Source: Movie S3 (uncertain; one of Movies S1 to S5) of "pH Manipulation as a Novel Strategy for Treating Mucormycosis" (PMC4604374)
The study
The authors expose spores of Mucorales, the fungi that cause mucormycosis, to different concentrations of acetic acid and other acids, and test germination, growth, survival and intracellular pH.

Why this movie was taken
It most likely belongs to a time-lapse series of Rhizopus microsporus spores filmed from before germination at different acetic acid concentrations. Which concentration this file shows, or whether it is the acid-free control, is not labelled. The medium for this series is not stated (the study used Sabouraud broth and serum-containing RPMI). Single greyscale panel, apparently transmitted light with no fluorescent marker; Nikon Eclipse Ti, 20× long-working-distance objective. The printed clock runs from 0 to 1080 min (18 h); 217 frames, so about 5 min apart if evenly spaced, though some frames are repeats. No scale bar.

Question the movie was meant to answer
What happens to a spore over 18 h in this condition: does it change in size or shape, germinate or grow, and if so when?

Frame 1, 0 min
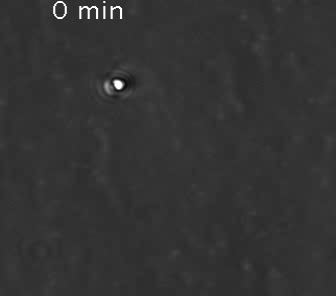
The system is a sporangiospore of *Rhizopus microsporus*, probably still dormant: a compact, thick-walled cell with dense, relatively dry cytoplasm and stored reserves. That density makes it refract light strongly, so it stands out here without any label as a small, very bright body with a dark rim. A bright crescent presses against one side; it could be a second spore, but it may equally be light refracted by the same one. No germ tube leaves it, and the faint marks elsewhere do not connect to it, so growth has not visibly begun.

In other work, Mucorales spores given nutrients and warmth first take up water, restart metabolism and swell evenly while building new wall. They then focus secretion and wall synthesis at one site, and a germ tube emerges and extends into a largely non-septate hypha. Acetic acid could block any of these steps: its undissociated form crosses the membrane, releases protons in the near-neutral cytosol and leaves acetate behind, and pumping the protons out costs ATP.

The movie will show whether this spore swells, polarises and grows, and when. A still, bright spore cannot yet be called dormant, inhibited or dead from this frame, and the acid dose is unknown.

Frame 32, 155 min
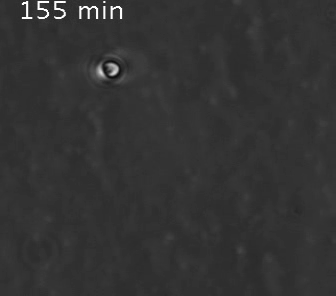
The spore has probably left dormancy and begun to swell, after a lag. Its outline does not widen measurably for about the first 80–90 min, then widens slowly to roughly 30% above its starting diameter by 155 min and stays round. Over the same later period its very bright, compact centre gives way to a less uniform interior, notched from about 65 min and with a dark patch clear on one side from about 105 min. A spore taking up water would change in this way: its cytoplasm becomes more dilute and refracts light less. The dark patch could be a vacuole or another internal body, but focus could also produce it.

The widening is the stronger sign. In a companion movie, spores that never germinate also lose much of their brightness and gain a dark patch while hardly widening, so those changes alone could be passive hydration or focus.

In *Rhizopus delemar*, even swelling also precedes the germ tube (PMC6158513), and blocking water channels prevents both (PMC4784744). If the swelling here is active, acid has not fully blocked this first step. No germ tube emerges, so the spore has not visibly polarised.

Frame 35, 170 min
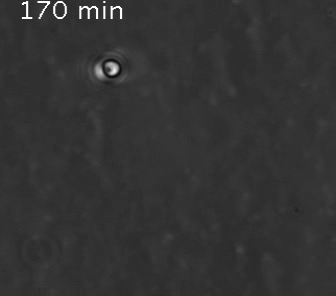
The spore is still swelling slowly and stays round and unpolarised: over these 15 minutes its diameter rises by only about 5%, which continues its earlier pace, and no point bulges, so no germ tube has emerged. A step this small is close to what can be resolved, but it gives no sign that swelling has stopped.

The dark patch inside stays on the same side of the spore but changes form, gaining a small bright centre at 165 min and shrinking to a small spot by 170 min. The rim and surrounding rings change at the same moments, so a small focus shift probably explains much of this, and it gives no evidence of a vacuole growing or contents being reorganised. Its steady position still fits a real internal body, such as a vacuole or lipid reserve. The intact, still refractile cell shows no sign of bursting or collapse, but that alone cannot separate slow germination from acid-imposed arrest.

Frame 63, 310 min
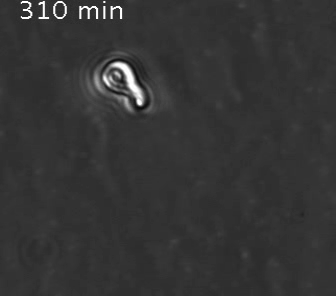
The spore has germinated: it swelled evenly, then polarised and sent out a germ tube. Its diameter grows by about two thirds between 170 and 265 min, faster toward the end, while it stays round, and reaches about 2.3 times its starting value. By 285 min one side bulges into a blunt corner, and by 310 min a tube about three quarters as long as the spore is wide extends from that site. Growth has thus switched from all-round expansion to one tip within about 45 min. In *Rhizopus delemar* in rich medium, spores likewise swell about 2.6-fold in diameter before a tube emerges (PMC6158513).

In other filamentous fungi, such a switch gathers polarity proteins and actin at one site, where vesicles deliver membrane and wall-building enzymes while turgor pushes the softened wall outward. That machinery is probably acting here, though nothing labels it.

Sustained swelling followed by a tube rules out a dead spore or passive hydration alone, so any acid present has at most delayed germination. The pale crescent now also edges the tube on the same side, so it is probably refracted light, not a second spore.

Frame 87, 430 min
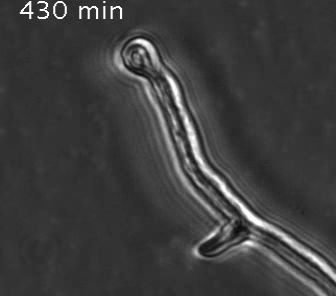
The germ tube has become a hypha growing at its tip, and it now starts a second growth site. The tip covers about 0.7 spore diameters between 310 and 330 min but about 2.6 between 370 and 390 min, so extension speeds up nearly fourfold before the tip reaches the edge of the field at about 405 min. The spore does not swell comparably, so growth is still concentrated at the tip. In other fungi, a longer hypha gathers wall vesicles from more cytoplasm, which would explain this acceleration.

A slight bulge appears on the older shaft, well behind the tip, at 420 min, and by 430 min it is a short, blunt side branch. Probably surplus vesicles and polarity machinery set up a new tip there, as in other branching fungi. Mottling along the shaft may be vacuoles or other organelles, though focus also alters it; no cross-wall is evident.

Accelerating growth and branching argue against strong, sustained acid inhibition, but cannot separate an acid-free control from a tolerated dose. The whole germling also shifts by about half a spore diameter by 430 min while faint background marks stay in place, so hyphal pushing is likelier than stage drift.

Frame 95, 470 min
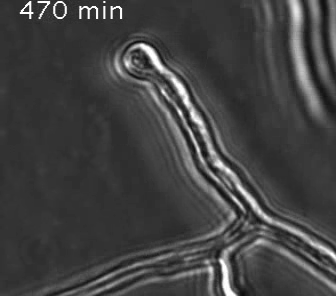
The germling is turning into a branching mycelium: its side branch now grows at full speed and produces a branch of its own. The first branch advances just over one spore diameter between 430 and 435 min, then about one and a half per 5 min, and leaves the field by 450 min. That is about twice the rate the primary tip had last shown, though that tip was still accelerating when it left view. At 455 min a small nub appears on this branch near its base, and by 465 min it is a hypha reaching the edge of the field.

In other fungi, mature hyphal trunks feed vesicles to several tips, which probably lets this young branch elongate so quickly. The new branch is unusually bright, perhaps because it grows at a different height.

At 465 min another, out-of-focus hypha enters beside the germling, and its end lies about two spore diameters farther in by 470 min. That is faster than either tip followed here, so it may be partly sliding as well as growing. The old shaft swings slightly, perhaps pushed by growing branches. Any acid present is not restraining growth strongly.

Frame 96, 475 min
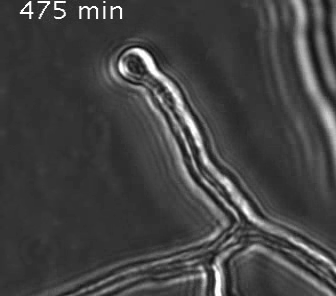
The mycelium's original spore and first shaft now act as old, non-growing parts that are moved about by the rest. The spore stays the same size and sends out no second germ tube. Spore, shaft and fork shift together by about a quarter of a spore diameter toward the side branches, but the neighbouring out-of-focus hypha does not shift with them, so simple stage drift is unlikely. Probably turgor-driven tips beyond the field push against something or anchor, and the stiff-walled germling slides and pivots in response; medium flow could also contribute.

The neighbouring hypha now runs out of the field alongside the germling with its end hidden. Its lengthening in view could therefore come from tip growth, from sliding, or from both.

Dark bodies become clearer in the shaft beside the spore. They could be vacuoles or organelles carried by cytoplasmic streaming, but the spore rim also brightens, so focus may explain them. No collapse or new branch is visible, so any acid present still permits growth.

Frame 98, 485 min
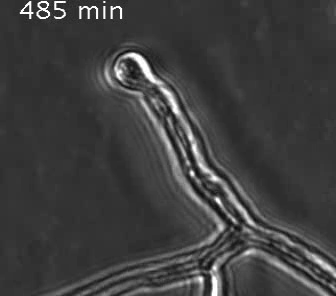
The germling is now a plumbing trunk for tips growing out of view, and its contents are probably being carried along it. In the shaft, the dark and bright bodies form a different pattern in every frame, with several bright granules appearing near the fork by 485 min, while the wall outlines change much less. That makes real movement of vacuoles, lipid bodies or other organelles more likely than focus alone, though five-minute sampling cannot track a body or show flow direction. In other mucoralean hyphae, few cross-walls allow bulk flow and motor-driven transport toward distant tips.

Spore, shaft and fork slide together by about a fifth of a spore diameter, without widening or branching. The neighbouring hypha moves sideways the opposite way and is gone by 485 min. Hyphae extend only at tips, so it was probably pushed or bent.

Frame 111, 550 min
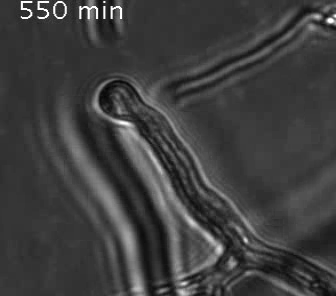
The colony is now filling in: fresh hyphal tips grow into the space around the old germling, which adds no visible growth of its own. A hypha entering from the far side of the shaft advances about one and a half spore diameters every 10 minutes from 530 to 550 min and nearly reaches the spore. Its rear bend stays put, so this is true tip extension rather than the displacement suspected for the earlier neighbour. A second, strongly defocused hypha, probably at another height, crosses the side branch and runs up beside the shaft somewhat faster; another appears beyond the spore by 550 min. Their origins are unseen, and no fusion is evident.

The shaft swings by over a spore diameter at its spore end by 530 min, then partly returns without changing length, as expected of a stiff hypha pushed by growing neighbours. Rounded bodies stand out inside at 520–530 min, probably vacuoles or lipid bodies, then give way to finer streaks, although focus also changes. Sustained extension still argues against strong acid inhibition.

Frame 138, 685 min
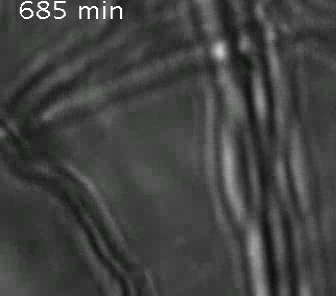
The mycelium is crowding over the old germling and now moves as a connected mat. The thin hypha has crossed the first shaft by 565 min and leaves the field by 595 min, its tip still advancing at least one spore diameter every 10 minutes. It keeps going on the far side and fuses with nothing visibly, so it probably passed above or below. A broader, defocused hypha lies across it by 595–600 min, its free end just beyond the crossing.

The defocused neighbour comes to lie against the shaft by 595 min, and by 640 min several roughly parallel hyphae form a loose bundle there. From 620 min the fork, the crossing hypha and the bundle travel the same way, about five spore diameters by 685 min, taking the spore out of view by 625 min. Unlike the earlier separate slides, this shared movement fits an entangled mat pushed by growth elsewhere, though stage drift is equally possible. The whole field also blurs, perhaps because the mat lifts, so smoother contents do not show that streaming has stopped. The added hyphae still argue against strong inhibition.

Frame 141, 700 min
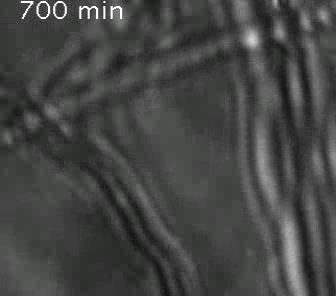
The mycelium is still being moved as a linked mat, and it is probably still thickening. The parallel bundle and the hyphae linked to it travel the same way by about one hyphal width. Their steps grow at each time point, with most of the movement after 690 min. The bundle keeps its internal spacing, so its hyphae are not extending or separating within this view. The bent hypha at the other side straightens near the crossing as it moves, which stage drift alone would not do; turgor-driven growth elsewhere probably pulls or pushes it, though some drift remains possible.

Defocused bands appear at the field edge behind the crossing at 695 min. By 700 min, mottling covers that region and rounded bright bodies lie along the crossing. Probably more hyphae have arrived at another height, but no tip can be followed. The bodies could be vacuoles, lipid bodies or overlapping walls, and focus may contribute. No collapse is visible, so nothing suggests late-acting acid damage.

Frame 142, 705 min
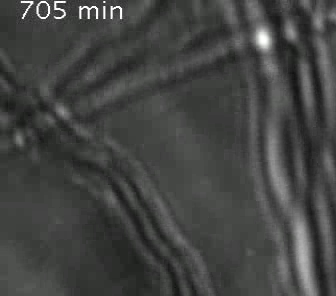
The mycelium moves as one piece and shows no measurable growth in this view. The bundle, linking hypha, crossing and bent hypha all shift the same way by roughly a third to a half of a hyphal width, with little change in their spacing or angles. Such uniform motion fits an entangled mat pushed by tips elsewhere, but stage drift would look much the same, and the straightening seen earlier does not continue.

Behind the crossing, the mottling resolves into long, roughly parallel walls. This supports overlapping hyphae at another height and weakens the idea that the mottling was internal vacuoles or lipid bodies; focus probably changed. The bright body where the linking hypha meets the bundle intensifies but keeps its place beside those walls. It could be a lipid body or light focused by overlapping hyphae, and it gives no evidence of streaming. The hyphae keep intact outlines, with no visible collapse.

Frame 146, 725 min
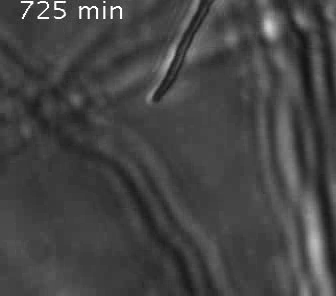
The mycelium is still making actively growing tips twelve hours in. A thin, sharply focused hypha, just visible at the field edge by 710 min, advances at each time point to 725 min, by roughly four of its own widths every 5 minutes. Its tip keeps nearly the same heading and its visible shaft does not swing, so this is probably tip extension, with turgor and steady delivery of wall vesicles behind it. Its rear is out of view, so some forward sliding cannot be excluded. No branch forms behind the tip.

The new hypha crosses the linking hypha without turning, stopping or visibly fusing. It is in focus while the older hyphae are not, so it probably grows at a different height, through space they have left open.

Bundle and crossing shift together, mostly between 720 and 725 min, against the tip's direction; mat movement and stage drift both remain possible. Continued extension argues against late-acting growth arrest in this condition.

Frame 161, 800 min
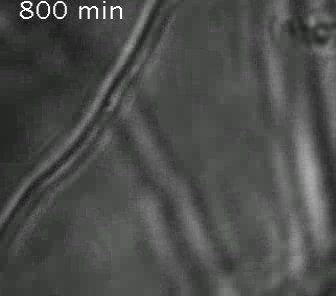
The mycelium's new hypha keeps growing across the old ones. Its tip passes the bent hypha by 750 min and leaves the field by 785 min. Between 725 and 760 min its net advance is only about two hyphal widths per 5 minutes, slower than before, then quickens. Its shaft also bows toward the bundle by several widths after 760 min while the bundle hardly moves. Hyphal pushing or bending fits this better than stage drift, and makes tip displacement a poor measure of growth rate.

By 800 min the bent hypha seems to branch from the new one, but it was there before the tip arrived; this is overlap, with no evidence of fusion. The older crossing fades as it shifts or defocuses, so its disappearance does not show lysis. The new shaft looks wider, perhaps maturing, but its multiplied fringes point to defocus.

A dark-outlined, granular body enters over the bundle from 785 min, and its front moves farther in at each time point: probably another hypha advancing, though a spore or debris is possible. Growth is evidently not arrested by 13 hours.

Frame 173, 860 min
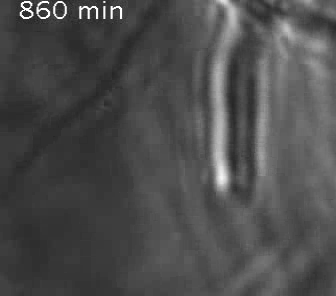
The mycelium has two growing tips in view at 14 hours. The dark body proves continuous with a long oblique band, so it is a hypha rather than debris or a lone spore. Its granular front moves steadily inward until about 840 min while features behind the front shift much less, so it is probably extending; its granules may be organelles or surface texture.

A broad hypha enters beside it by 825 min and lengthens until 860 min. The stretch beyond its bend grows by roughly one apparent hyphal width per 10 minutes from 840 to 860 min, so its tip is truly extending, probably by continued vesicle delivery and turgor. Its multiple fringes suggest defocus, so neither a trunk-like hypha nor slower growth can be inferred from its breadth. The bright spot at one side of its end is not evidence of a tip organelle.

Until 840 min the thin hypha slides away from the nearly stationary bundle, as a deforming mat would. Then hyphae across the view shift together, but a small dark speck, perhaps on the dish, holds its place, which favours mat movement over stage drift. Older hyphae fade during these shifts; defocus is likelier than lysis.

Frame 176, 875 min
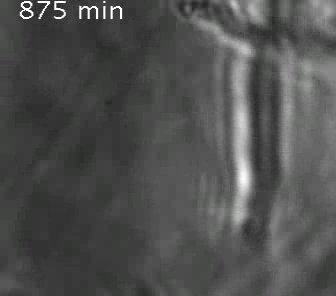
The broad hypha is still growing at its tip, and its newest stretch now bends slightly. The tip advances at every time point, by roughly one apparent hyphal width in 15 minutes. The bright spot on its flank, at the end of the hypha at 860 min, keeps almost the same position along this path while a narrower, slightly angled stretch appears beyond it. Added length explains that better than the whole shaft sliding forward, although the spot is probably an optical effect and an imperfect landmark. The bend could mean that wall delivery shifted to one side of the apex, or that something deflected it.

The shaft also moves sideways by about half its width. The granular band slides along it, mostly after 865 min, and covers its earlier bend, while the faint bands beyond the tip hardly move. Such unequal motion favours mat deformation over drift alone. The thin oblique hypha on the far side fades, probably through defocus rather than lysis. Growth thus continues beyond 14.5 hours.

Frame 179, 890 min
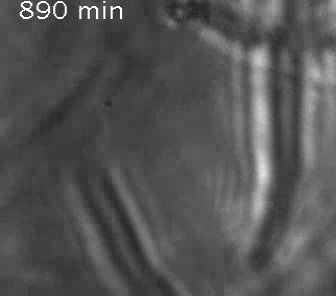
The mycelium is adding another growing tip at nearly 15 hours. A hypha enters from the edge opposite the granular band by 880 min, perhaps just visible at 875 min, and advances about two-thirds of its apparent width every 5 minutes. Its rear bend hardly moves after 885 min, so the shaft is lengthening at the tip rather than sliding in.

The broad hypha also extends beyond its bend, but after 880 min at only about half its earlier pace. So short a slowing cannot be called arrest, especially in a defocused tip. Its end leans further toward the newcomer because the shaft moves sideways while the tip keeps its lateral position. Probably the tip is snagged or touching something, although active turning remains possible. The granular band slides the opposite way, which stage drift cannot explain and mat deformation can.

The thin oblique hypha on the far side sharpens again, supporting the earlier reading that it had defocused rather than lysed.

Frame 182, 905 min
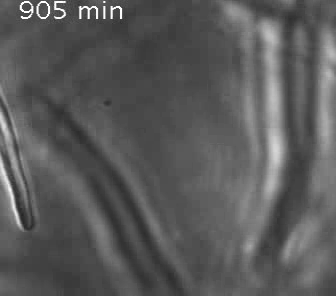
The mycelium now has three elongating hyphae in view, so tip growth continues past 15 hours. A thin, sharply focused hypha, absent at 895 min, enters by 900 min and advances about three of its own widths by 905 min. Its smooth, rounded end fits an active apex, probably fed by wall vesicles, though its hidden rear could also be sliding forward.

The newcomer from the opposite edge keeps advancing, fastest after 900 min. Its front curves toward the thin hypha while its middle shifts the other way, so active turning and bending by the mat cannot be separated. No contact or fusion is evident.

The broad hypha's shaft and the granular band pull back together, yet its tip hardly moves. The stretch beyond its bend therefore lengthens by roughly half a width, so the slowing at 890 min was probably not arrest, although defocus blurs the tip. The old oblique hypha fades again, probably from defocus rather than lysis.

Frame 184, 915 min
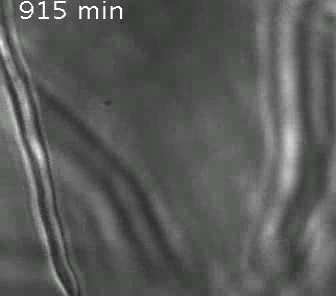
The thin hypha is still extending at its tip past 15 hours, now crossing in front of the hypha from the opposite edge. Its apex advances about two of its own widths by 910 min and at least as far again by 915 min, when it reaches the edge of the field. A slight kink and a bright internal body hold nearly the same level along the shaft from 910 to 915 min, which favours new wall laid down at the apex over forward sliding. The body could be a vacuole or lipid body, and it gives no sign of streaming.

The thin shaft also swings sideways by nearly two widths, mostly before 910 min. The other two hyphae move the same way but less, and the one being crossed curves more, so the mat is probably deforming, with some drift possible. The crossing shows no fusion, and the sharp focus of only one partner suggests different heights. Growth of the two defocused tips cannot be judged here.

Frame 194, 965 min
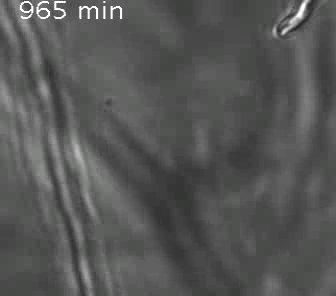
The mycelium is still sending new tips into the space at 16 hours. A narrow, sharply focused hypha, barely at the field edge if present at 955 min, projects about three to four of its own widths by 965 min. Its smooth, rounded end fits an active apex, and the distance matches the earlier thin hypha's rate, but forward sliding cannot yet be excluded.

The curved hypha from the opposite edge probably also branches. From about 940 min an out-of-focus arm leaves it on the side facing the broad hypha and lengthens at each time point, reaching most of the way across the gap by 965 min. It stays joined to the same place on its parent, though blur cannot exclude a separate hypha crossing there. The curved hypha has probably also grown past the thin one: from 925 min a broad band continues in line with it on the far side.

The thin hypha's fringes multiply, from defocus or from a second hypha alongside, so real thickening is unproven. The broad hypha jumps outward after 955 min while the thin one does not follow, favouring mat deformation over drift alone. Its blurred tip cannot be judged, and its fading is not evidence of lysis.

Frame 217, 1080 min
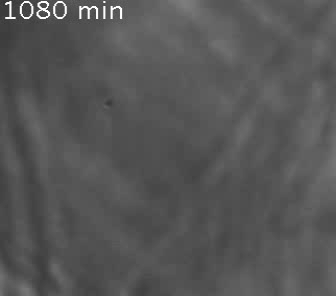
The mycelium keeps making fast-growing tips until at least 1030 min, before defocus hides them. The hypha that had just entered at 965 min advances about nine of its own widths by 985 min and leaves the field by 1005 min. A second sharp tip is already climbing from the same edge toward the bundle at 1000 min, adds roughly seven widths between 1005 and 1020 min, and passes over the bundle by 1030 min with no clear fusion. The two shafts meet at the edge from 1010 min and shift together by 1040 min. The second cannot be a branch of the first, because it was in view before the first tip reached that edge; the Y they form is therefore probably a crossing.

By 1060–1080 min the whole network is blurred and no tip can be followed, probably because the thick mat has shifted in height. This shows neither lysis nor arrest.

Over 18 h, then, the spore swelled, germinated by about 310 min and founded a branching mycelium. Any acetic acid present was tolerated, but this movie cannot show whether the condition was acid-free.

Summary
The spore swelled, broke symmetry once and founded a branching mycelium. It kept its size for about 80–90 min, then widened by roughly 30% by 155 min and refracted light less strongly, as expected of a cell taking up water. Its diameter grew by another two thirds between 170 and 265 min, to about 2.3 times the original, while it stayed round. One side bulged by 285 min, and by 310 min the germ tube was about three quarters as long as the spore was wide. In other filamentous fungi, polarity proteins and actin direct wall vesicles to such a site while turgor pushes the wall outward; that probably happened here, unlabelled.

The tip sped up nearly fourfold by 390 min. A side branch began at 420 min and branched again by 455–465 min. By 470 min the spore and first shaft served as a non-growing trunk, later pushed about; the spore had left view by 625 min. Further hyphae kept crossing the space, and the last tip that could be followed advanced until 1030 min. Blur then hid the network, without evidence of lysis or arrest.

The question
For this spore, the movie answers clearly: it enlarges, germinates and grows. Swelling begins at about 85–90 min, the first bulge appears by 285 min, the germ tube by 310 min, and branching at 420–465 min. Polarised growth therefore began between 265 and 285 min. Early swelling is less certain, because focus affects apparent size. The course resembles *Rhizopus delemar* in rich medium, which swells about 2.6-fold and mostly has tubes longer than the spore by 4–5 h (PMC6158513).

Later growth is answered only partly: new tips extend until 1030 min, but their origins lie out of view, so they cannot all be assigned to this spore. The effect of acetic acid is not answered here, because the condition is unlabelled. Four companion movies on the same clock help: in two, no spore germinates in 18 h; in two, the first bulges come earlier, by about 170 and 235 min. This would fit a dose series in which the spore here was slowed but not stopped. The doses are unknown and few spores are shown, so natural variation could also explain the order, and this movie gives no germination frequency.

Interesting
1. The spore made one germ tube and no second while in view, although its shaft branched. The first tip may capture the polarity machinery and vesicles. The observation is firm and the mechanism a guess; one spore in a companion movie put out two opposite tubes, so a single tube is not a fixed rule. Count germ tubes across many spores and conditions, and ablate the first tip to see whether the spore makes another.

2. The first branch soon grew about one and a half to two times as fast as the primary tip last had. The larger trunk may supply it with more vesicles and cytoplasm. I am fairly confident of the speeds and unsure of the cause, since the primary tip was still accelerating when it left view. In *Rhizopus stolonifer*, the last 500 µm of a hypha keeps growing when cut from the rest (PMC7138781), so distant supply may not be needed. Track both tips in a wider field with labelled vesicles, and sever the trunk at different distances.

3. Hyphae crossed others without visibly fusing. They may ignore neighbours, or simply pass at different heights, which defocus makes likely. Confidence is low. Confine hyphae to one plane in shallow channels, and test fusion by mixing strains carrying differently tagged cytoplasm.

